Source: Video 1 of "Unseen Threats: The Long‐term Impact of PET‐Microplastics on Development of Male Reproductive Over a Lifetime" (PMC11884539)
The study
The authors fed male C57BL/6N mice PET microplastics, made by grinding water bottles, in their feed at 5 mg per week from 5 to 34 weeks of age (group "PET"). They compared the testis, epididymis, hormones, sperm and testis gene expression with those of control mice ("CON").

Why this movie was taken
It is one of six clips (Videos S1-S6) used to compare sperm motility in CON and PET. The label in the first frame, "PET (1)", indicates a sample from the PET group, probably the first of several; the given first and last frames show a single field and no CON panel. It is unstained brightfield, with no fluorescent marker. The sperm appear to come from the cauda epididymis, as in the paper's sperm analysis. Videos were taken with 10x or 40x objectives; which one was used here is not stated. The printed scale bar is 30 µm, but mouse sperm are usually about 120 µm long, so treat it with caution. No clock is printed, and frame interval and playback speed are not given.

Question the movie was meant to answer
How do sperm from a mouse fed PET microplastics move, for comparison with sperm from control mice?

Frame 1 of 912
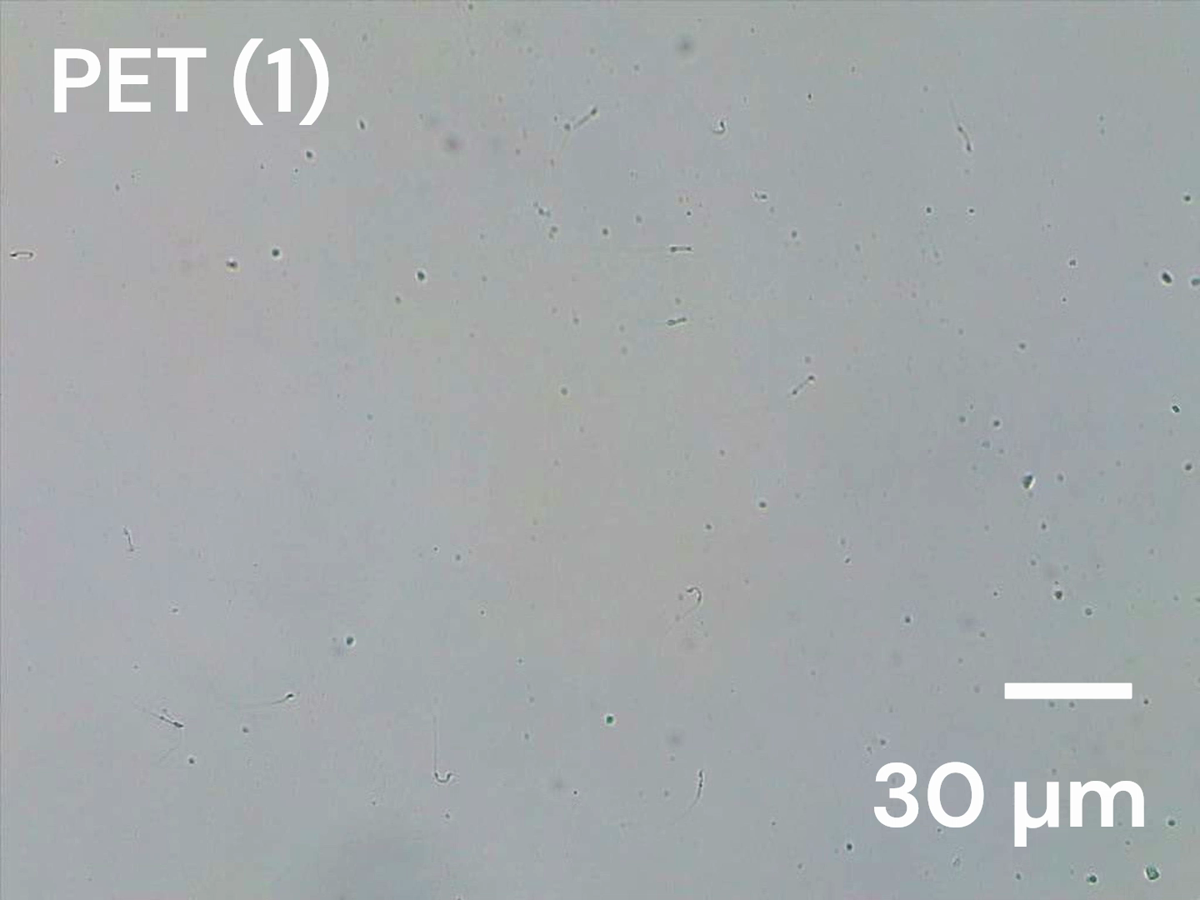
These are mouse sperm, probably released from the cauda epididymis of a male fed PET microplastics. Each cell normally has a hooked head carrying the DNA and acrosome, a midpiece wrapped in mitochondria, and a long, tapering principal piece. Axonemal dyneins slide microtubules to bend the flagellum, using ATP from glycolysis along the principal piece and from midpiece respiration. Cauda sperm are stored quiescent; in suitable medium, bicarbonate-driven cAMP signalling and calcium entry raise their beating. The clip asks whether these exposed sperm swim progressively, twitch in place or stay still, for comparison with controls.

The suspension here is sparse, with roughly a dozen recognisable sperm lying singly and in no common direction. A few trail a thin, gently curved tail, but several are hooked or hairpin-shaped near the head end, and others look like short rods with a dark body at each end. These could be midpieces folded back, retained cytoplasmic droplets, or live cells caught mid-bend; faint distal tails are easily lost at this contrast. The many small round bodies are probably shed droplets and cell debris, and nothing identifies them as plastic. One still cannot show motility, and without a control field neither sparseness nor shape can be attributed to PET.

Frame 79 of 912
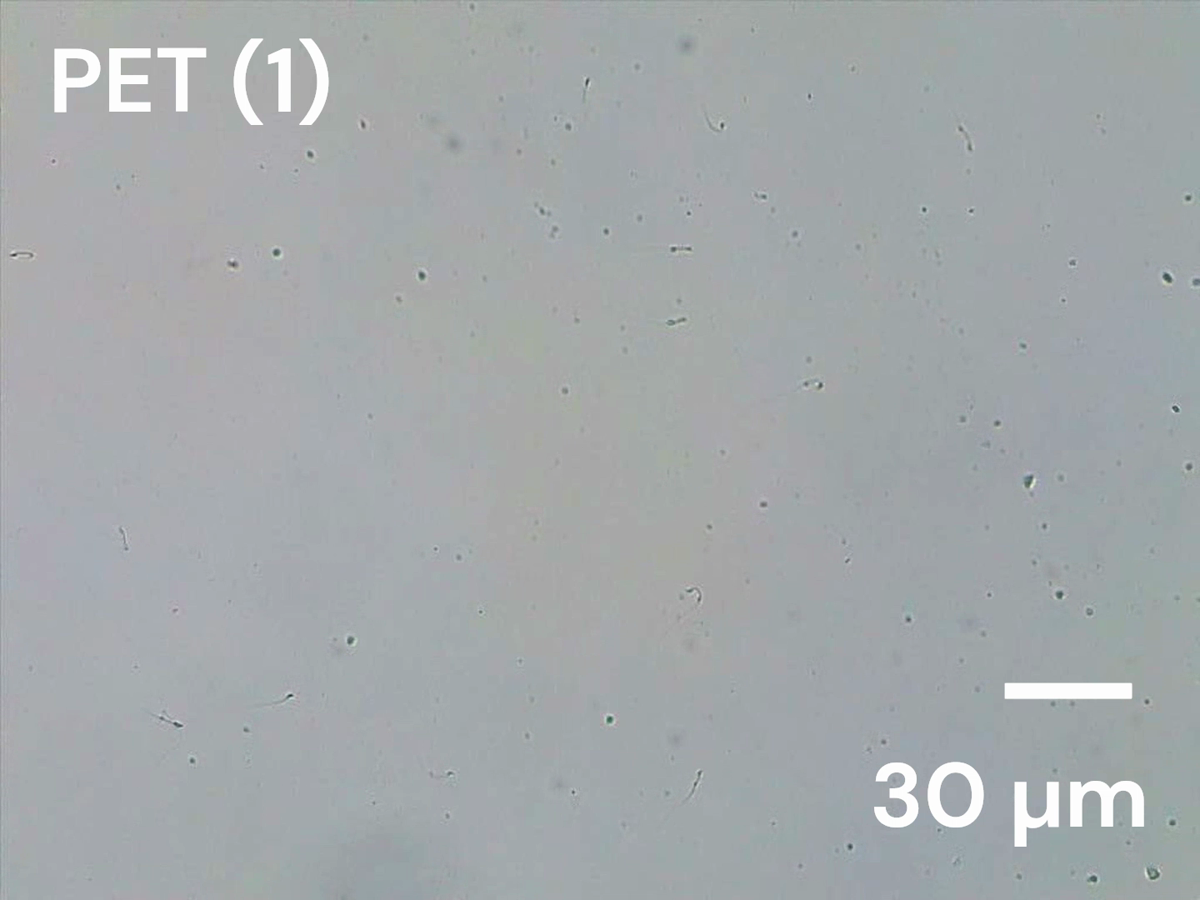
Most active sperm are beating in place, but one is starting to swim. Near the top, a sperm bends its flagellum to one side and then the other and moves head first about two thirds of a head-plus-midpiece length, leaving behind a small body that had looked like part of it. That body and the surrounding debris shift far less, so dynein-driven beating rather than fluid flow carries this cell forward.

One sperm right of centre switches repeatedly between rod and hairpin, and the hooked cell near the bottom opens and re-forms its bend, yet both stay within about a cell length of where they began. Their axonemes therefore still have ATP and can bend; thrust is probably lost because part of the cell sticks to the glass, or because the bends are too stiff or asymmetric to drive forward swimming.

Two short rods above the centre and the hooked cell at the edge keep the same shape, which makes fixed folding or immotility likelier than a bend caught mid-beat. No sperm crosses the field, but without controls this cannot be attributed to PET.

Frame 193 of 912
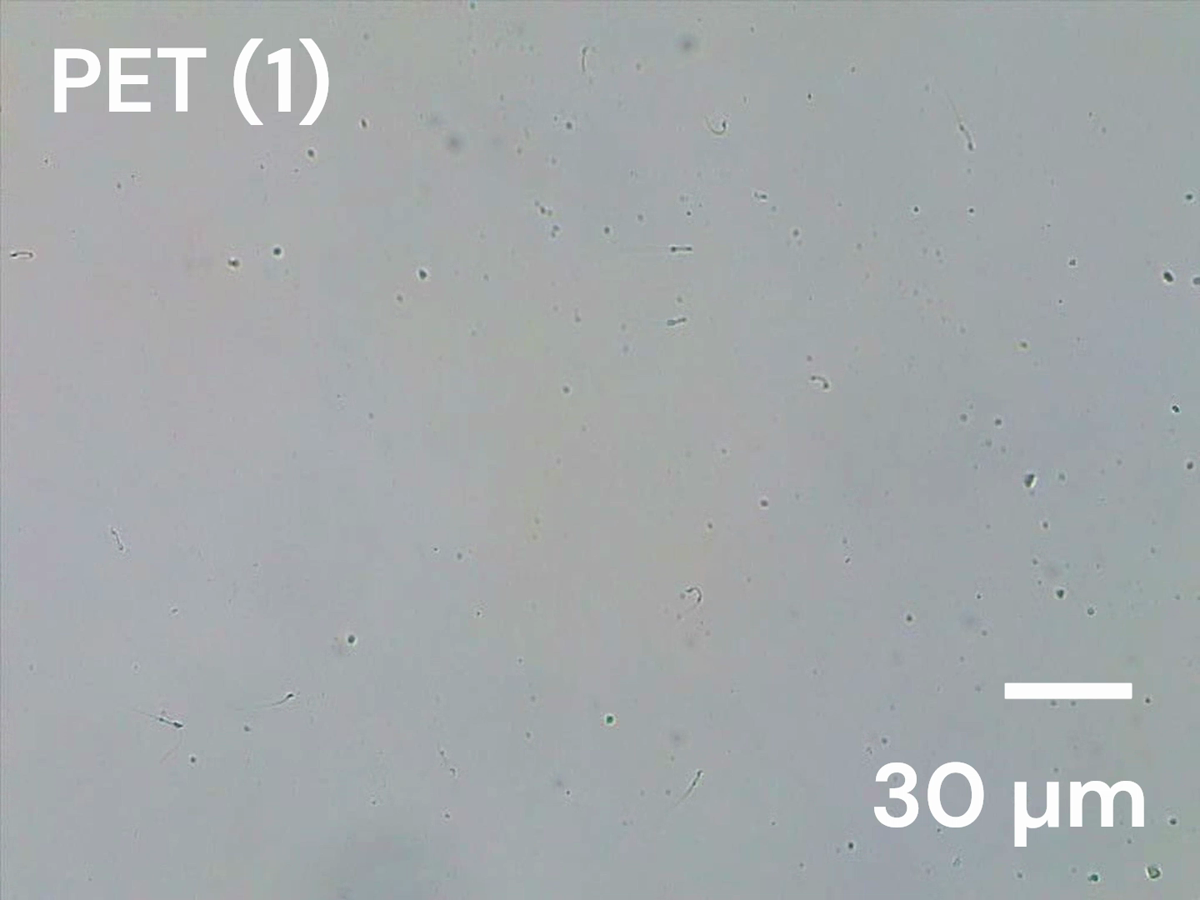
The sample now shows three behaviours: one sperm swims slowly, a few beat nearly in place, and a larger group hardly moves. The swimmer near the top hooks its head end to one side, straightens, hooks to the other side and repeats, at roughly 55 frames per cycle, and gains about one head-plus-midpiece length toward the field edge. Because its bends alternate, dynein on opposing sides of the axoneme is probably acting in turn, which keeps its path nearly straight.

The sperm right of centre still alternates between a near-straight rod and a hairpin, creeping only about a third of a rod length, and the low hooked cell closes into a V and then reopens along a different axis. These cells are also using ATP to power dynein, but most of each bend is spent on pivoting, as expected if part of the cell is stuck or the beat is inefficient.

The two rods, the edge hook and most long-tailed sperm hold their positions. A faint line now seems to extend from the upper rod, so it may be a head and midpiece with an inconspicuous tail rather than a folded cell. The left-hand sperm tilts slowly, but a few small particles shift as far, so drift could explain it; the debris is not all fixed, as I implied earlier.

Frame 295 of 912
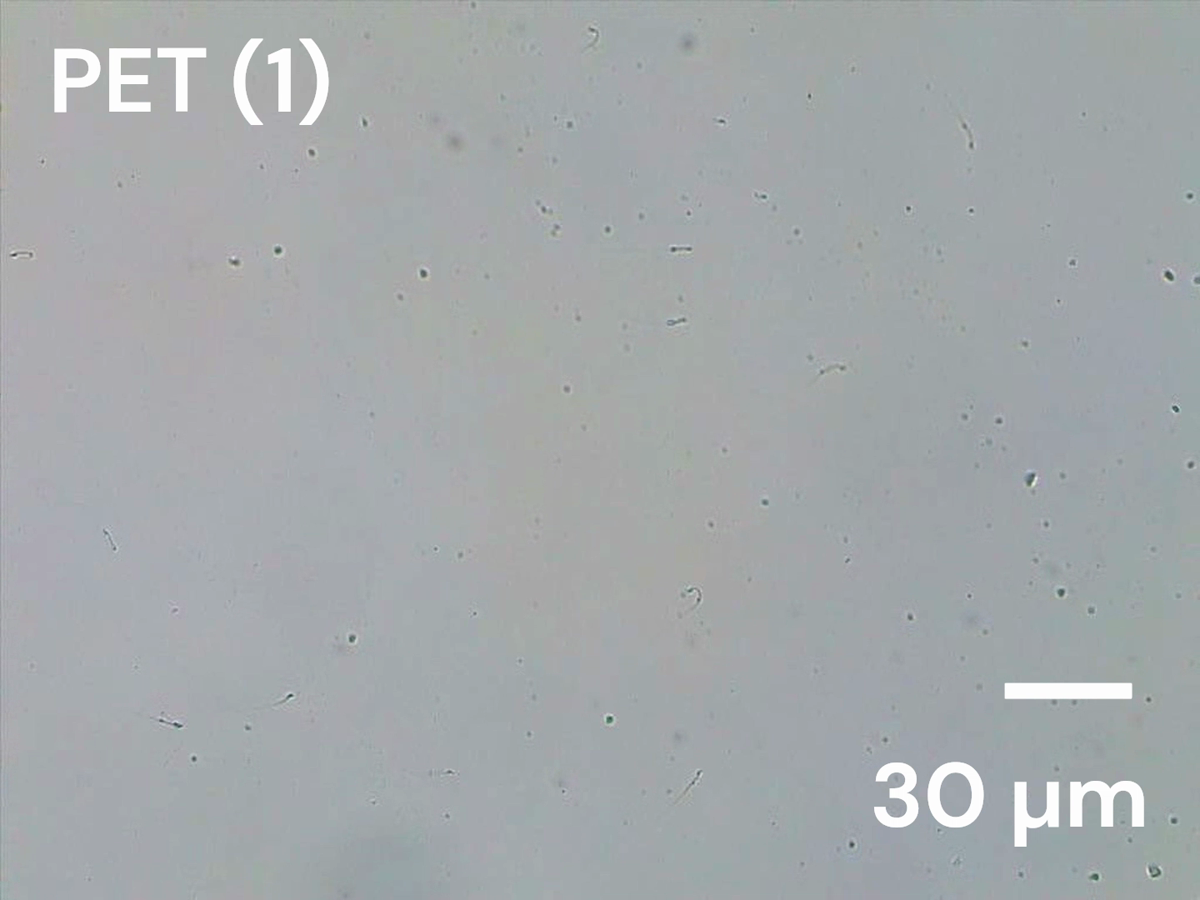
The swimmer near the top keeps its steady pace, advancing about another head-plus-midpiece length toward the edge of the field while its head end hooks alternately to each side. Its axoneme is therefore turning ATP into thrust, though slowly: about half a head-plus-midpiece length per beat cycle. The sperm right of centre opens from a hairpin into a longer, shallow curve and creeps a little under half a rod length, more than nearby debris moves.

A second sperm near the top shrinks from a clear U to a small dark body, and the low hooked cell to a short streak; both are probably rolling or bending out of the focal plane, since mouse sperm bend in three dimensions, rather than losing a tail.

The two rods and the edge hook remain rigid. The left-hand sperm slips sideways by about as much as free particles elsewhere, and in the same direction, strengthening the case for passive drift. Several long-tailed sperm keep their heads in place while the visible tail changes in curve or length. Weak flagellar beating with a stuck head is therefore possible, although low contrast could also hide the tail, so a still head need not mean a dead cell.

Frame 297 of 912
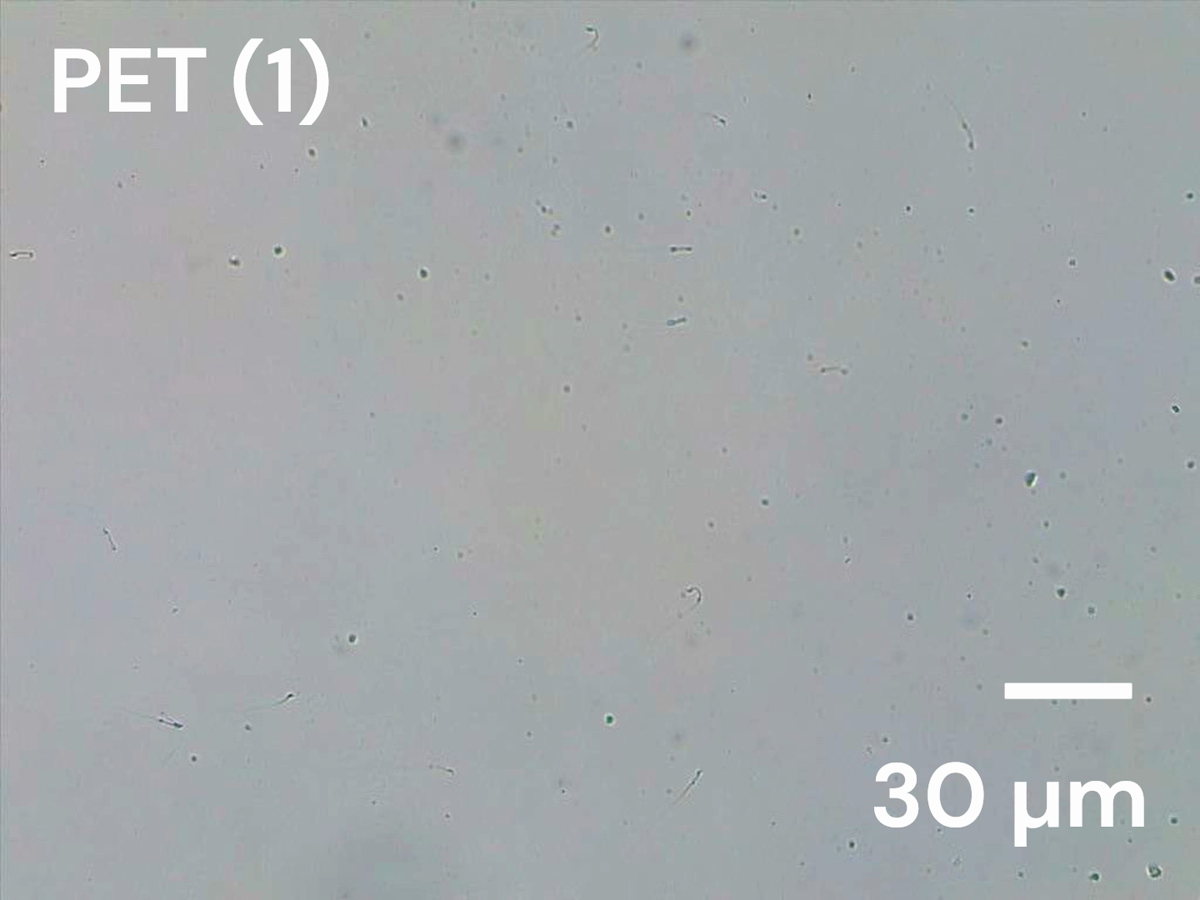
These two frames catch only a small part of each beat, so they show bending but could not show swimming. The swimmer close to the upper edge turns its head end further into a hook. The other sperm near the top, which had shrunk to a dark body, is already a slanted streak with a thin tail, and the low hooked cell lengthens into a shallow arc. Their quick return supports rolling or out-of-plane bending over tail loss. The shallow-curved sperm right of centre tips its arch toward its leading end while staying in place, so dynein is still bending its axoneme.

Faint tails also emerge from sperm whose heads have not moved, including both rods. That makes the rods more likely to be a head and midpiece with a thin principal piece trailing behind than cells folded in half, though it does not show that they are alive. Because tails sharpen across the field at once, image compression probably hid them before, so changes in visible tail length, which I took as possible weak beating, are poor evidence for it.

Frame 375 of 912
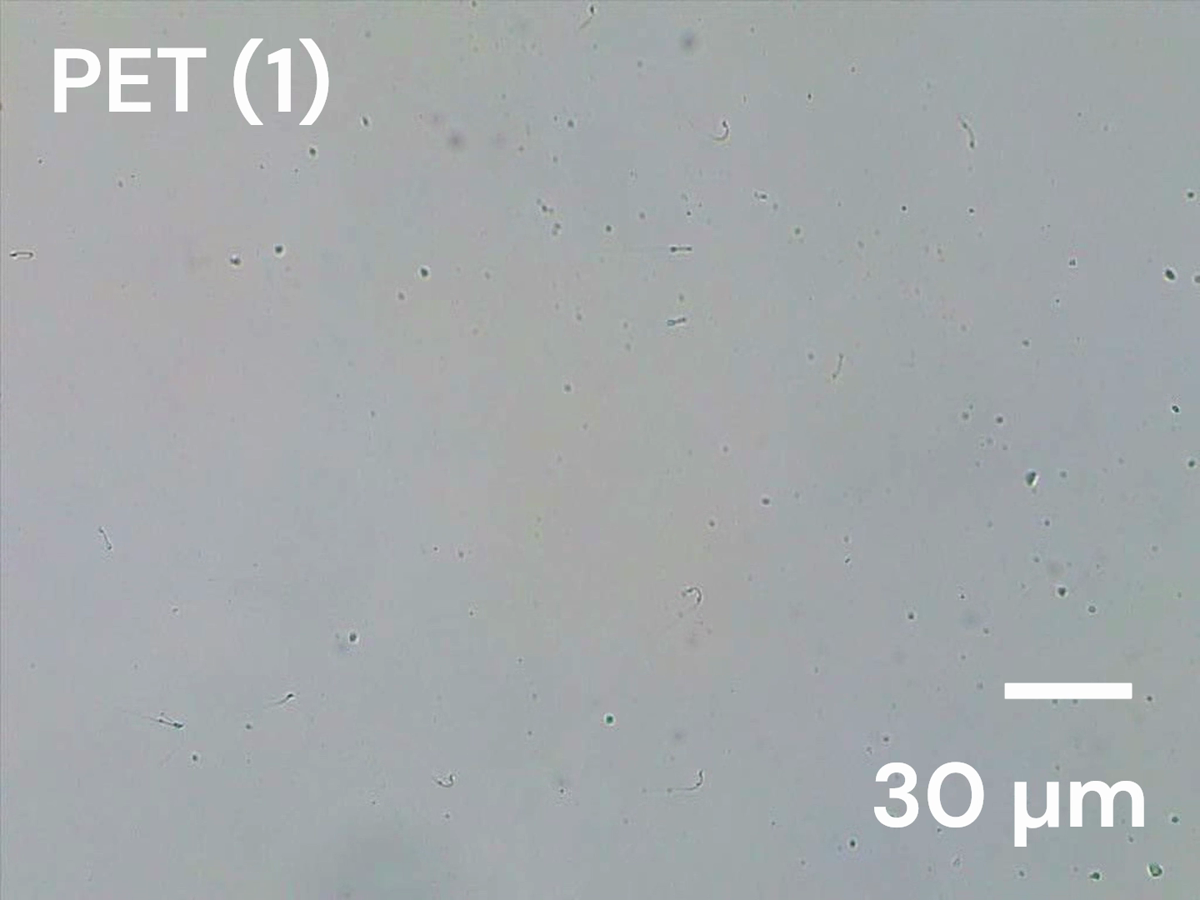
The swimmer near the top has almost reached the edge of the field, advancing about two thirds of a head-plus-midpiece length with the same alternating bends; since the first frame it has covered about three such lengths, far more than the debris it left behind. A sperm that had looked passive now becomes active. Near the bottom, the long-tailed sperm right of centre starts as a straight streak, curves, then carries its tail sideways into an L while one end, probably the head, stays put. That sweep changes the direction of the cell, so it is better evidence for live dynein than a tail merely fading in and out. I should therefore not have grouped all the still-headed, long-tailed sperm as inactive.

The other sperm near the top, earlier a streak, has curled into a hook and is hooked each time it is seen afterwards. A strongly one-sided bend, perhaps calcium-driven, would turn the head rather than propel it. The shallow-curved sperm right of centre pivots through changing angles and creeps about a third of a rod length, and the low hooked cell closes again.

The rods, the edge hook and the looped sperm below centre keep their shapes.

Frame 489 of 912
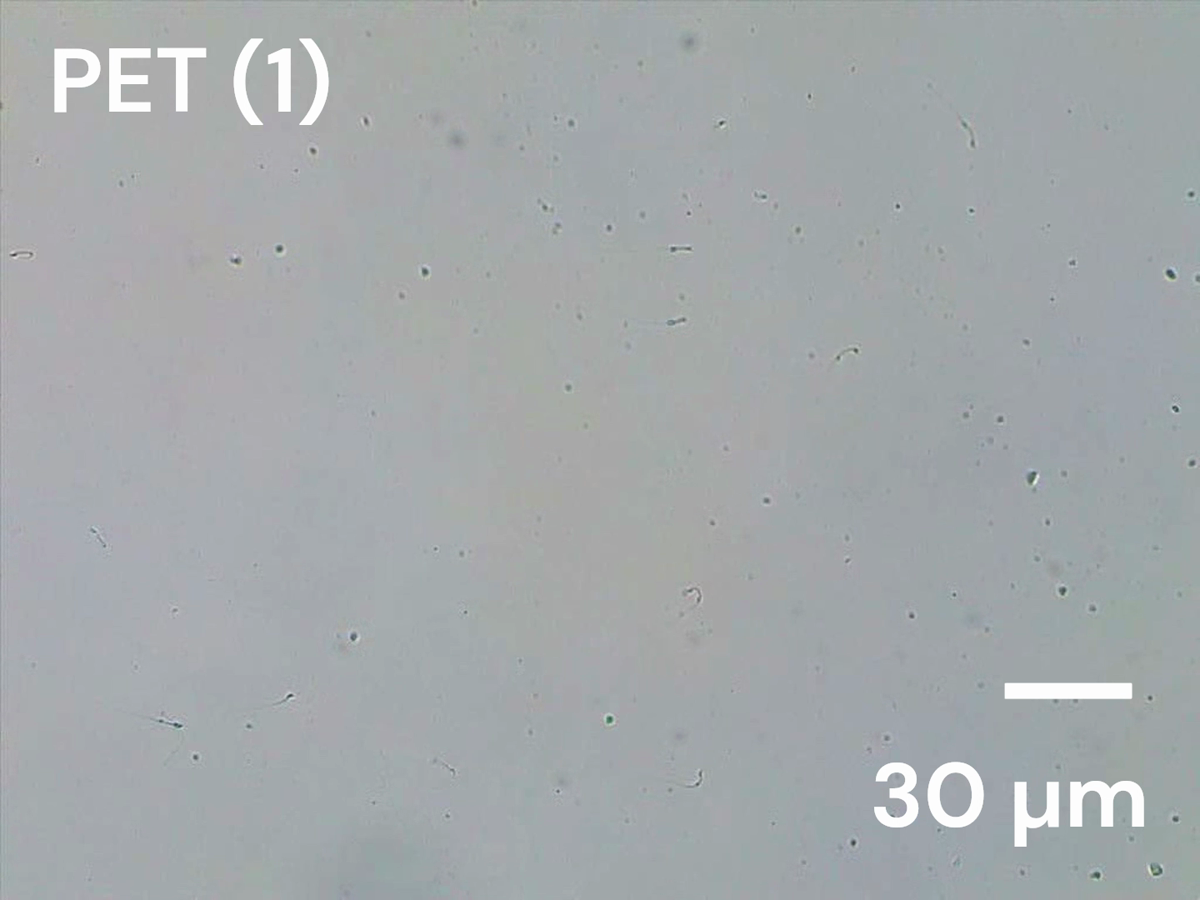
The one clear swimmer leaves the field. It beats its way over the upper edge, with its head crossing first, the bent midpiece next and the tail last, until nothing of it remains. Over its whole path it has travelled between three and four head-plus-midpiece lengths in a nearly straight line, while the debris it left behind barely shifts, so this is slow progressive swimming rather than drift.

The other active sperm turn ATP mostly into bending, and one of them now shows where it may be anchored. The hooked sperm near the top fades to a dark spot at one end of its former hook, after being hooked again partway through. Probably its head is stuck while the flagellum swings out of focus, so its hook was not the steady posture I suggested earlier. The shallow-curved sperm right of centre cycles through arch, flat streak and hook and creeps nearly half a rod length, and the low hooked cell opens from a V into a streak.

The left-hand sperm keeps its rod shape and moves in the direction of several loose particles, as expected of passive drift. The two rods, edge hook and looped sperm stay fixed.

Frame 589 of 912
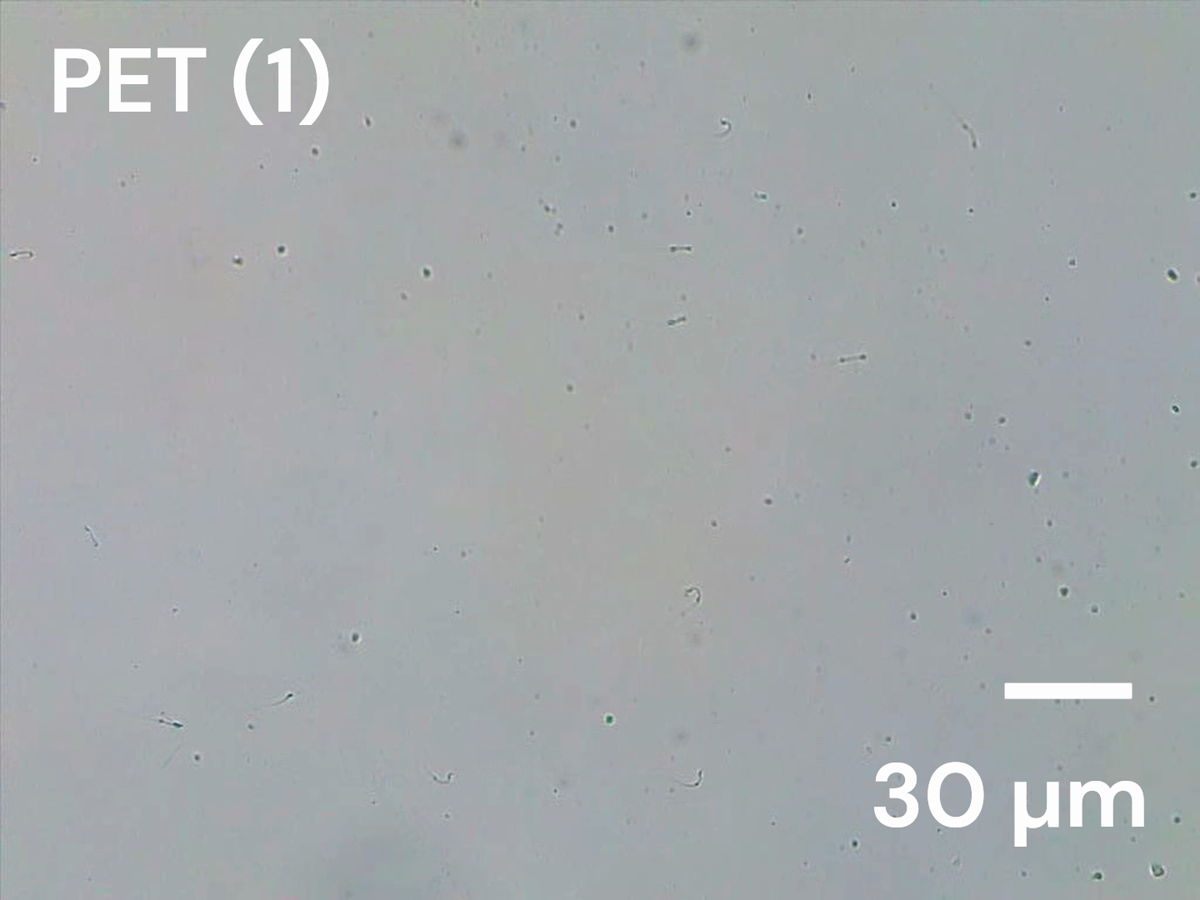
The remaining beating sperm still cycle through large bends with little travel. The sperm right of centre unrolls from an arch into a streak, hooks, straightens at a new tilt, hooks again and ends nearly straight, showing a dark body at each end of a short rod with a thin tail beyond. That resembles the two immobile rods but here belongs to a live cell, so the second body is probably a cytoplasmic droplet at the far end of the midpiece rather than a sign of folding. In other mouse work the droplet moves down to this midpiece end during epididymal maturation, is only a tiny vesicle in cauda sperm and is usually shed later [PMC9941515].

The sperm near the top alternates between spot, hook and tailed streak around a dark body that stays put, supporting a tethered head and sweeping flagellum. The low hooked cell closes from a streak into a U.

The long-tailed sperm near the bottom keeps its L shape, so its earlier sweep was not followed by obvious sustained beating. The left-hand sperm drifts alongside some loose particles; the rods, edge hook and looped sperm stay fixed.

